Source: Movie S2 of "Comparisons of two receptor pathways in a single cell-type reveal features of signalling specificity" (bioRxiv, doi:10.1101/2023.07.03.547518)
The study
The authors compare two receptor pathways in one root cell type, the endodermis of living Arabidopsis thaliana seedlings: SGN3, a developmental receptor activated by the peptide CIF2, and FLS2, an immune receptor activated by the bacterial peptide flg22. Their "2-in-Endo" line (pSGN3::FLS2-GFP fls2 cif1 cif2) expresses FLS2 from the endodermal SGN3 promoter and lacks its own CIF1 and CIF2, so each pathway can be triggered by adding its peptide.

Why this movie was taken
It follows one transcriptional reporter, pPRK1::NLS-3xmVenus, in 2-in-Endo roots. The PRK1 promoter drives a yellow fluorescent protein sent to nuclei, so nuclear brightness reports promoter activity. Left: 1 µM CIF2; right: 1 µM flg22. Five-day-old seedlings lay under agar containing the peptide. Colour shows intensity (bar at lower right: dark/blue low, yellow/white high). Confocal, one frame per hour for 8 h; printed clock 00:00 to 08:00 (h:min); some frames in the file are repeats. The exact delay between peptide addition and 00:00, and the position along the root, are not stated. Scale bars 25 µm.

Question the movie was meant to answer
Does the reporter signal change over time under each peptide, and how do the two treatments compare?

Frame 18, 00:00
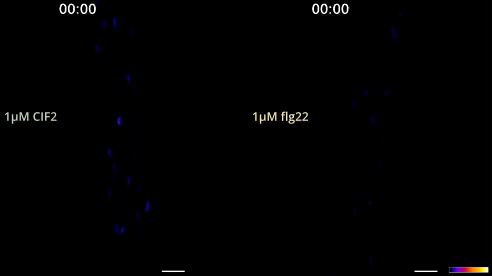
The endodermis, the cell layer enclosing the root's vascular core, is being asked whether two receptors in the same cells drive the same gene to the same extent. Other work shows that CIF peptides made in the stele reach SGN3 on endodermal cells until the lignified Casparian strip seals the gaps between them, so SGN3 signalling monitors barrier integrity [PMC11183077]. FLS2 instead detects bacterial flagellin through flg22. Both are leucine-rich-repeat receptor kinases that can engage kinase cascades and reactive oxygen production [PMC7196915]. Here the endodermis carries both receptors, and without CIF1 and CIF2, SGN3 should be largely idle until peptide is added.

At 00:00 the PRK1 promoter is only weakly active in both roots. Scattered nuclei, elongated along the root axis, hold mVenus near the bottom of the intensity scale. The two roots do not start level: the clearest nuclei of the CIF2 root are roughly three times as bright as those of the flg22 root, which are barely detectable. This could be basal promoter activity varying between cells and roots, or an early response, since the delay after peptide addition is unknown. Cell outlines are not shown, so the frame alone cannot assign these nuclei to the endodermis. Because mVenus must be transcribed, translated, matured and imported, nuclear brightness will lag behind receptor activation, and later comparisons should consider each root's own starting level.

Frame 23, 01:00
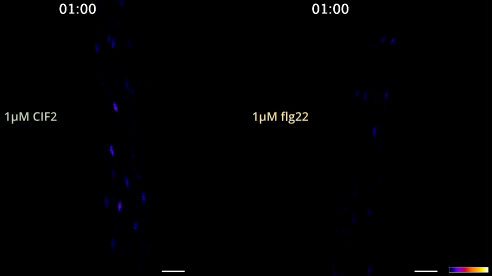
Both roots show a slight rise in PRK1 promoter output, still near the bottom of the scale. In the CIF2 root, three nuclei along the axis now stand out where one clearly did before, and several neighbours remain dim. In the flg22 root, a few nuclei that were barely detectable have become clearer, but most are still very faint. mVenus is therefore accumulating unevenly from cell to cell, and CIF2 keeps its initial lead.

A small gain is plausible this early: in other work, receptor kinases of this type trigger MAP kinase phosphorylation within minutes, whereas a fluorescent protein needs longer to build up. Uneven peptide access or differences in cell maturity could explain why some nuclei lead, but that is a guess. The nuclei have also shifted, through root growth, nuclear movement or drift, so not every one can be matched, and a change in focal depth could mimic part of this modest rise. It is not yet firm evidence of induction by either peptide.

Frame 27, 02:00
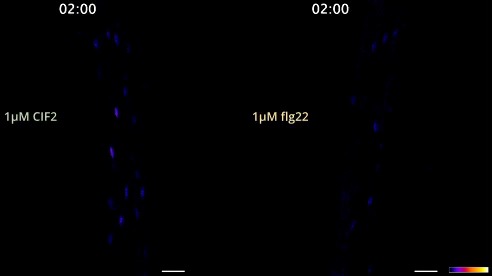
PRK1 promoter output has hardly changed in the CIF2 root over this hour, but it has kept most of what it gained by 01:00. The two brightest nuclei hold their level; the lower of them was dim at 00:00 and has now been bright in the same place for two hourly images. The third nucleus that stood out at 01:00 has dimmed a little as it shifted down the root by about 14 µm, perhaps leaving the best focus. Holding in two cells makes a passing change of focus a weaker explanation for the early rise, although gains in some cells and a loss in another do not look like coordinated induction.

The flg22 root is still dim, yet more of its nuclei can now be made out and one in its lower part is clearly brighter than at 01:00. A small rise from a very low start has therefore continued over two hours. Faint signal now also traces part of its cell files; this lies outside nuclei, so it should not be counted as promoter activity. It could be wall autofluorescence, FLS2-GFP leaking into the mVenus channel, or mVenus not held in nuclei.

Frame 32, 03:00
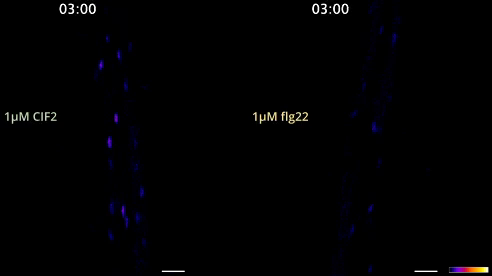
The CIF2-treated root is raising PRK1 promoter output: about four nuclei now stand out where two did at 02:00. The two leaders have brightened only modestly, so the gain comes largely from other cells joining them, as expected if mVenus accumulates at different rates from cell to cell. It remains low on the scale. If the two leaders are the same nuclei, they have moved closer together along the root, which whole-root drift cannot explain; nuclei probably travelled within their cells, so some may also have entered or left focus.

In the flg22 root, the clearest nuclei have edged up again. They are still dim, but the mid-root and lower nuclei that led at 02:00 remain the leaders, and a nucleus near the top of the outer file has joined them. This looks like slow mVenus build-up from a lower starting level, though a better focus could contribute.

Faint non-nuclear signal now appears in the CIF2 root too, where it fills the body of an elongated cell with a flat upper end, so it is not specific to flg22. Shared FLS2-GFP, autofluorescence, or mVenus outside nuclei would fit.

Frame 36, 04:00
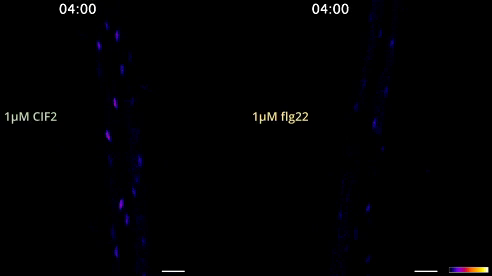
The CIF2-treated root has kept the gain seen at 03:00 and added to it, so a slow rise in PRK1 promoter output is now credible. The four leading nuclei remain among the brightest, one now has a stronger patch, and a few dimmer neighbours have edged up. All are still low on the scale, so mVenus is probably accumulating gradually in some cells rather than being switched on sharply across the tissue.

The two nuclei that had drawn together at 03:00 have separated again, and those further up have moved farther than those below, by up to about 20 µm. Over the same hour the faintly outlined cell beside them kept its upper end in place to within a few µm. Nuclei are therefore probably moving within nearly stationary cells, and tissue growth or drift is an unlikely cause; changing focus could still explain small brightness differences.

In the flg22 root, the leading nuclei are slightly brighter again while some others have faded. The clearest are now two to three times as bright as the clearest at 00:00, so its PRK1 output has probably risen a little too, but none approaches the CIF2 leaders. Whether FLS2 drives this small rise cannot be told without an untreated root.

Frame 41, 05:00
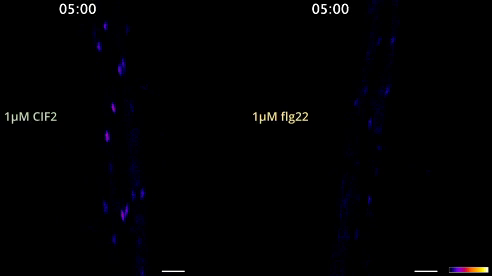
The CIF2-treated root holds its PRK1 promoter output with a slight further gain. Its leading nuclei remain bright, with marginally stronger cores, and a formerly dim nucleus nearer the top has brightened. Because the leaders have now stayed bright for three consecutive hourly images, a chance change of focus is a less likely explanation for their signal. mVenus is probably being made only slightly faster than it is lost, so SGN3-linked induction, if that is what this is, remains shallow and confined to some cells.

Nuclei again moved by different amounts: two leaders in the same file barely shifted, while a lower one moved down beside a dimmer neighbour. This supports nuclei travelling within their cells, although some of the apparent pairing could be different nuclei coming into focus.

The flg22 root shows no net gain over this hour: its clearest nucleus at 04:00 is slightly dimmer while one in the outer file has brightened. The nuclei remain above their 00:00 level, so the small early rise has been kept but has stopped growing. Slow mVenus build-up alone would predict a continuing increase, so a weak or brief promoter response is the likelier reading.

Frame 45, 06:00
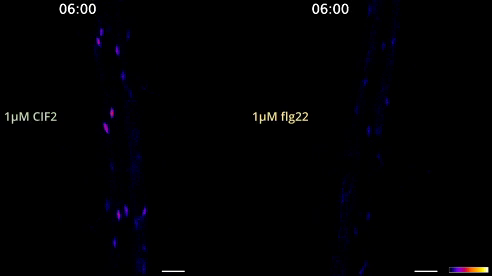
The CIF2-treated root is still raising PRK1 promoter output, and this is the largest hourly gain so far, now reaching more cells. One of the two mid-root leaders has a clearly stronger core than at 05:00, the other has also gained, and nuclei near the top and at the lower edge of the file have brightened. Gains at several separate points along the root are hard to attribute to one shift in focus, so continued mVenus production under SGN3 signalling is the likelier reading. Output is still in the lower part of the scale, and some neighbours remain dim.

The two leaders moved toward each other, one down and one up, roughly halving the distance between them, which again points to nuclei travelling within their cells. The upper pair is gone, with one nucleus now above and one below its former position; they may have separated, but identity is uncertain.

In the flg22 root, nuclei have shifted but hold the faint level reached by 04:00, so the gap is widening because only the CIF2 root keeps rising. Without another flg22 readout here, this could reflect FLS2 driving PRK1 only weakly or weak receptor activation.

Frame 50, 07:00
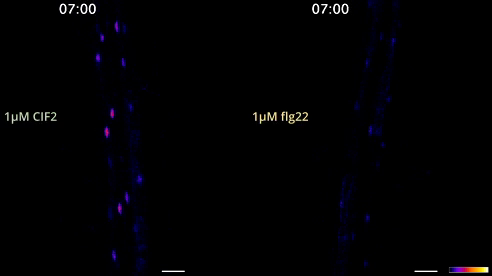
The CIF2-treated root is still raising PRK1 promoter output, but over this hour the gain is mainly in cells that were already responding. The lower of the two mid-root leaders now has a core as bright as its partner's, while the partner holds level, and the leader in the lower root has also brightened. A nucleus at the top, probably one that moved up its file, is stronger too. Most others keep roughly their earlier signal, and one of the pair at the upper outer edge has dimmed. The brightened mid-root nucleus also looks more compact, so a change in its shape or orientation may add to its peak signal alongside new mVenus. Even these leaders remain below mid-scale.

If the nearest matches are correct, the upper-edge pair moved down and spread apart while nuclei in the adjacent file moved up. Opposite movements within one root cannot come from drift of the whole root, and the faintly outlined cell alongside stays in place, which strengthens the case for nuclei travelling within their cells.

In the flg22 root, a mid-root and a lower nucleus are marginally clearer and others are unchanged or fainter. Its output holds near the low level reached by 04:00, so the contrast with CIF2 persists as a difference in size and duration of the rise.

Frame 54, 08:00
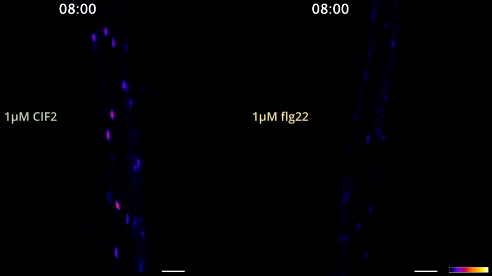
The CIF2-treated root ends the series with PRK1 promoter output clearly above its starting level, but over this last hour the rise in its nuclei has nearly levelled off. The upper mid-root leader holds and the lower one has a slightly weaker core, while the lower-root leader gains a stronger one. mVenus production and loss may be nearing balance in the leaders, though one interval cannot establish a plateau. Even these nuclei remain below mid-scale, so SGN3-linked induction is gradual and uneven.

Upper nuclei rearranged while the mid-root leaders barely moved. If nearest matches are correct, one travelled about 25 µm down its file as another rose, again favouring movement within cells.

The flg22 root remains faint, and its clearest mid-root nucleus has dimmed, but its clearest nuclei are still roughly two to three times as bright as the clearest at 00:00. Relative to its own very low start, that is not far from the roughly three- to fourfold gain of the CIF2 root; what differs most is that the flg22 rise stopped early and stayed small in absolute terms. Near the floor of the display, such ratios are uncertain. This fits a CIF2-preferential rather than clearly CIF2-exclusive output, and with one root each and no untreated control it cannot prove pathway specificity.

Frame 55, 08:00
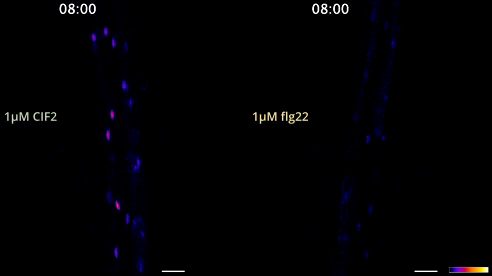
Neither root has changed: the clock still reads 08:00, and every nucleus keeps its position and brightness, so this is a repeat of the same time point rather than a further hour of biology. The steady mVenus signal in the CIF2-treated leaders therefore adds no support for a plateau in PRK1 promoter output, which still rests on the single interval from 07:00 to 08:00. Likewise, the persistent faintness of the flg22-treated nuclei is not a new observation. The comparison stands as it did: a slow, uneven and larger rise with CIF2, and with flg22 a small early rise from a very low start that stopped growing by about 04:00.

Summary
The Arabidopsis endodermis here carries two receptor kinases: SGN3, which senses CIF peptides and guides barrier formation, and FLS2, which senses bacterial flg22. With CIF1 and CIF2 absent, each pathway should depend on added peptide. The PRK1 promoter drives nuclear mVenus, a delayed readout because the protein must be made, matured and imported, and one that can persist after transcription falls.

At 00:00 both roots had weak promoter output, about three times higher in the root given CIF2. A small rise appeared in both by 01:00 and was largely kept at 02:00. From 03:00 to 05:00 more nuclei in the CIF2 root became and stayed brighter; the largest hourly gain came by 06:00, and between 07:00 and 08:00 the rise nearly levelled off, still below mid-scale and uneven among cells. In the flg22 root the clearest nuclei grew to two to three times the starting brightness by about 04:00 and then stayed there, always far dimmer than the CIF2 leaders. Nuclei in both roots changed position, so many cannot be matched through time.

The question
The movie answers partly. The reporter rises slowly under CIF2: compare 00:00 and 02:00 with 05:00, 07:00 and 08:00, where several nuclei at separate points along the root are brighter, overall three- to fourfold. Under flg22 there is a small rise between 00:00 and 04:00 and no further growth. The absolute outputs differ strongly, but because the flg22 root began near the display floor, the relative gains differ much less. This supports PRK1 as a CIF2-preferential output in this line, rather than one that ignores flg22. In the study's companion movie of another reporter, pWRKY30 (Movie S3), flg22 gives a strong nuclear rise from 02:00 to 04:00 and CIF2 very little, so flg22 can activate FLS2 in this line and the weak PRK1 response is less likely to mean a dead peptide; it was not checked in this root. The movie is not decisive: there is one root per peptide, the starting levels differ, the timing of peptide addition is unknown, there is no mock treatment, and changing focus limits measurement of single nuclei.

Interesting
1. CIF2-treated cells respond unequally: mid-root leaders brighten while neighbours stay dim. One leader was already the brightest nucleus at 00:00, whereas the one below it began dim and caught up. Cell maturity, peptide access or basal promoter state could set response size. The unevenness is fairly certain, its cause is not. Test with 3D tracking, a constitutive nuclear reference and a Casparian strip marker.

2. Nuclei shift unequally along their files in both roots, some by 20 µm or more in an hour and in opposite directions, while from 04:00 on faintly outlined cells keep their ends in place to within a few µm. Movement within stationary cells is therefore likely, possibly routine and peptide-independent, though some matches are uncertain. Test with wall and nuclear markers at minute intervals, with mock treatment and actin inhibition.

3. Weak non-nuclear signal fills elongated cells with flat ends, appearing from 02:00 with flg22 and 03:00 with CIF2, and strengthening to the end in the CIF2 root. A constant FLS2-GFP crossover would not by itself explain a rise; accumulating FLS2-GFP, mVenus outside nuclei, autofluorescence or changing focus could. I am unsure which. Test with spectral imaging, reporter-free and FLS2-GFP-free controls, and lignin staining.

